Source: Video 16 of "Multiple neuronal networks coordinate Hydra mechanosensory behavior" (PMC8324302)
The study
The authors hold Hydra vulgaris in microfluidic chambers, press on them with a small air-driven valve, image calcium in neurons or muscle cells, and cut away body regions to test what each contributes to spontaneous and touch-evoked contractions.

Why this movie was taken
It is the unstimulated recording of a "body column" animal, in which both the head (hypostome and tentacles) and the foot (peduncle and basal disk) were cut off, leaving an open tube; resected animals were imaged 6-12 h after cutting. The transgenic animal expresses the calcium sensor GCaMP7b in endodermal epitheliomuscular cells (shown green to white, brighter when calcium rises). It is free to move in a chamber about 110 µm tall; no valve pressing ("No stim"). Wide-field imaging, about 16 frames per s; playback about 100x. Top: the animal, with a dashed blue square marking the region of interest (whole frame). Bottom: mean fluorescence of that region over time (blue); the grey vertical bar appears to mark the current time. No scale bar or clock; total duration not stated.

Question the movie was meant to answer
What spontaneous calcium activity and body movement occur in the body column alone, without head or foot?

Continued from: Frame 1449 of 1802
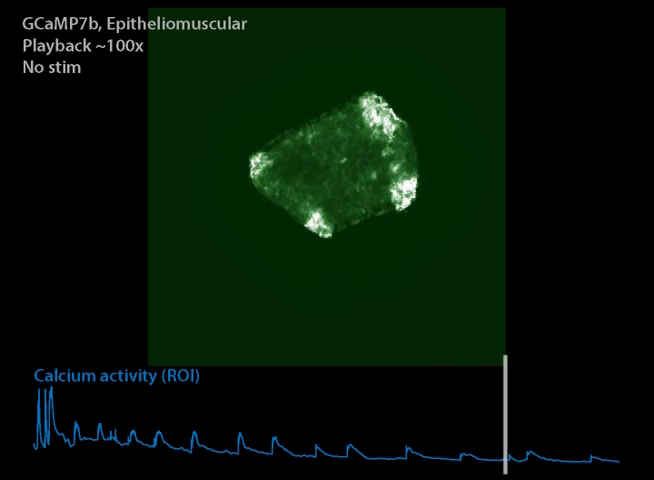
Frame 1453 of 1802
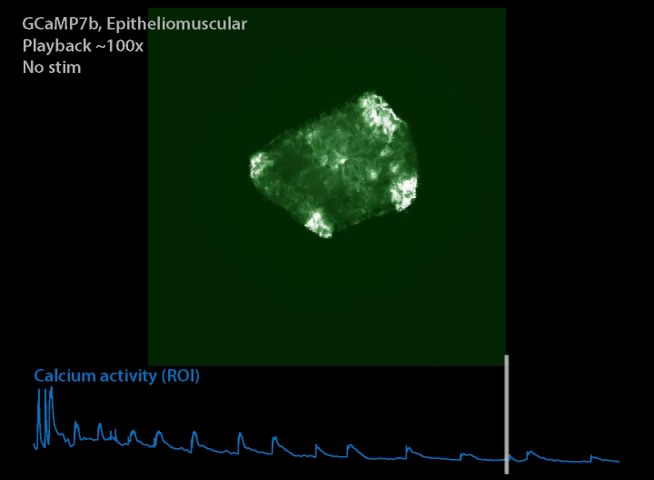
The body column begins another untouched excitation. Within a few frames, endodermal GCaMP rises diffusely through the mid-column and toward the blunt end, with many cell outlines emerging from tissue that was dim. The tube has not shortened, so crowding cannot explain the rise; calcium is either leading a contraction again or starting another weak pulse.

Recruitment is uneven as before: the tissue toward the straighter flank gains most, while that near the formerly tapered end lags. The brightest cluster forms around a mid-column cell that was already lit, which may be a more excitable site or one with more sensor. The breadth of the rise still favours nerve-net drive, gap-junction spread or both over that cell acting alone.

The small groups inside the blunt end brighten only modestly, so they fit my lead-in idea in timing but are not the strongest responders. The corner knobs barely change, though saturation could hide a rise. On the revised timing, this onset matches the rise of the sixth main transient, so a larger response may follow.

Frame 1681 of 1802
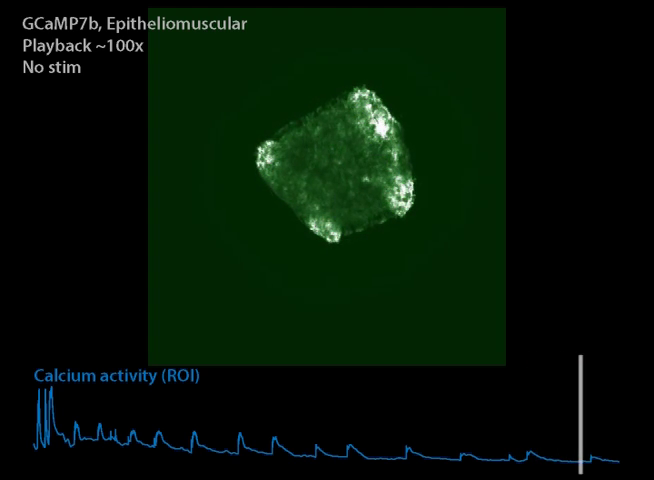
The diffuse rise proves to be the opening pulse of a sixth contraction without touch. That pulse alone shortens the tube by about 8%. As calcium eases, leaving a few lit mid-column cells, the tube briefly starts to re-extend. Calcium then returns more strongly and stays up for about 70 frames, with streaks across the long axis as expected for circular myonemes, and the tube shortens to about 16% below its starting length while its concave flank fills out. A small step before a larger peak matches the sixth main transient, further supporting the revised timing. A single pulse followed by a train is likely; perhaps the first pulse made the tissue easier to recruit.

Calcium then clears while the fragment stays broad, and the tube regains only part of its length, so lingering longitudinal tone or slow mechanical recovery probably limits its return. A strip between the blunt-end corners flares later and fades without another contraction, so activity there does not reliably lead to one. The corner knobs brighten somewhat during the contraction, from crowding or a shared response. Afterwards the blunt-end ones end dimmer and all are more broken up, consistent with cut-end calcium continuing to ease, although bleaching could contribute.

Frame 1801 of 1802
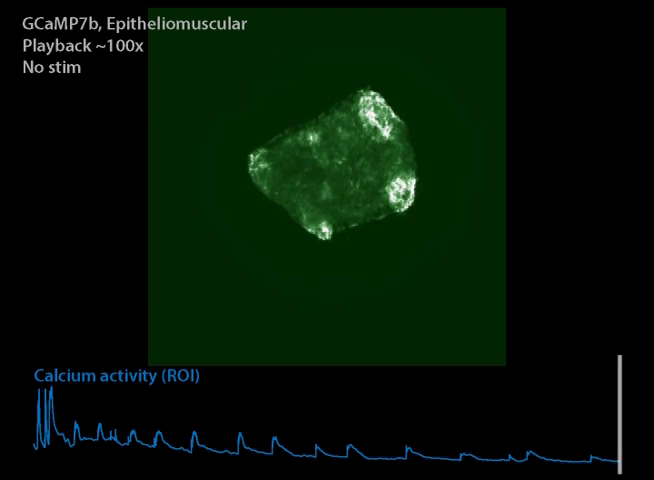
The body column stays quiet and slowly re-extends after its sixth contraction. The formerly tapered end moves outward, lengthening the tube by about 10%, and one flank turns slightly concave, without a tissue-wide GCaMP rise. Passive recoil, with longitudinal tone still fading, probably accounts for this better than new circular-muscle activity. The fragment's outline is now about 9% larger in area than at the start. In a chamber of fixed height that suggests fluid collecting inside healing ends, though flattening is possible.

Calcium at the cut ends keeps easing unevenly. The knobs at the formerly tapered end shrink to small clusters, and the strip between the blunt-end corners dims. The blunt-end knobs stay bright but open into rims around darker centres. Margin cells may be holding calcium while those inside clear it, though unfolding tissue could look the same.

Late on, a small cell group beside one flank brightens and persists without recruiting its neighbours. Similar groups have preceded contractions, but others led to none. On the revised timing, the clip ends just before the seventh main transient, so it cannot show whether this is a lead-in. Overall, six untouched contractions and two brief single-pulse shortenings show that the column needs neither head nor foot for spontaneous activity.

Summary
The Hydra body column is a tube of two muscular epithelia around enclosed fluid. In each event, endodermal GCaMP rises through most of the column, then the tube shortens. Because endodermal fibres are circular, unlabelled ectodermal longitudinal muscle probably does the shortening, recruited alongside by remaining neurons, gap junctions or both. Calcium clears first; slower re-extension probably reflects fading muscle tone and elastic mesoglea.

Three strong contractions began close together (from about frames 57, 173 and 237), each shortening the column by 18-24%. Weaker ones followed at longer intervals (from about 625, 989 and 1453), shortening it by 16-23%, often in visible pulses. Two single brief pulses (1189 and 1257) shortened it by only about 5-6%. Meanwhile the rounded fragment became four-cornered, its outline grew by about 9%, mostly after frame 600, and calcium stayed high at the cut-end corners, from about frame 720 at the first, easing from about 1253.

The movie has no clock, so times are frame numbers. The time bar runs about five times too fast: the trace matches the images only when stretched fivefold. The clip therefore shows the first fifth of the trace. If the trace lasts about 100 minutes, as in the companion recordings, the clip covers about 20 minutes.

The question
The movie answers this for about the first fifth of the recording. This headless, footless column generates repeated calcium events without touch, and all eight are followed by shortening: six larger contractions and two small ones. Between them the column re-extends slowly, and small cell groups fire locally.

It cannot show whether neurons or epithelium start the events, because neurons and ectoderm are unlabelled. Other work points to neurons: a body-column motor circuit fires just before longitudinal contraction [PMC8144215], and nerve cells are described as essential for spontaneous contraction [PMC3882753]. The gap-junction-linked pacemaker neurons of the lower body column and peduncle [PMC3882753] were probably at least partly cut away here. Across the full traces, the companion intact animal shows roughly 60 calcium peaks, a headless one about 12, and this column about 19. These are rough counts from one animal each, so they cannot separate surgery from individual variation, nor show whether healing or bleaching caused the decline.

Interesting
1. Calcium stays high at the cut-end corners. They brighten one after another (frames 720-1150); later the two blunt-end knobs open into bright rims around darker centres (1801). This could mark wound closure or remodelling. I am moderately sure calcium contributes, but folding could too. The growing outline may mean that healing ends now trap fluid. Test with a calcium-insensitive reporter in the same cells, actin imaging and volume measurement over longer recordings after cutting.

2. Shortening seems to follow how long excitation lasts more than how bright it gets. The pulse at 1257 nearly matches the early mid-column signal of the fifth contraction, yet shortens the tube by about 5% rather than 19%. Single pulses give small steps and trains give large ones. I am fairly sure of the pattern, but less of the cause, since starting length and stiffness also differ. Test with different-coloured calcium sensors in the two layers at full frame rate.

3. Small mid-column groups are sometimes lit before the whole column responds (before 625, 989 and 1453), yet others fire alone. They may be initiation sites, or simply cells with more sensor; my confidence is low. Test with faster imaging, neuronal co-labelling, local ablation, and recordings in nerve-free or gap-junction-blocked columns.

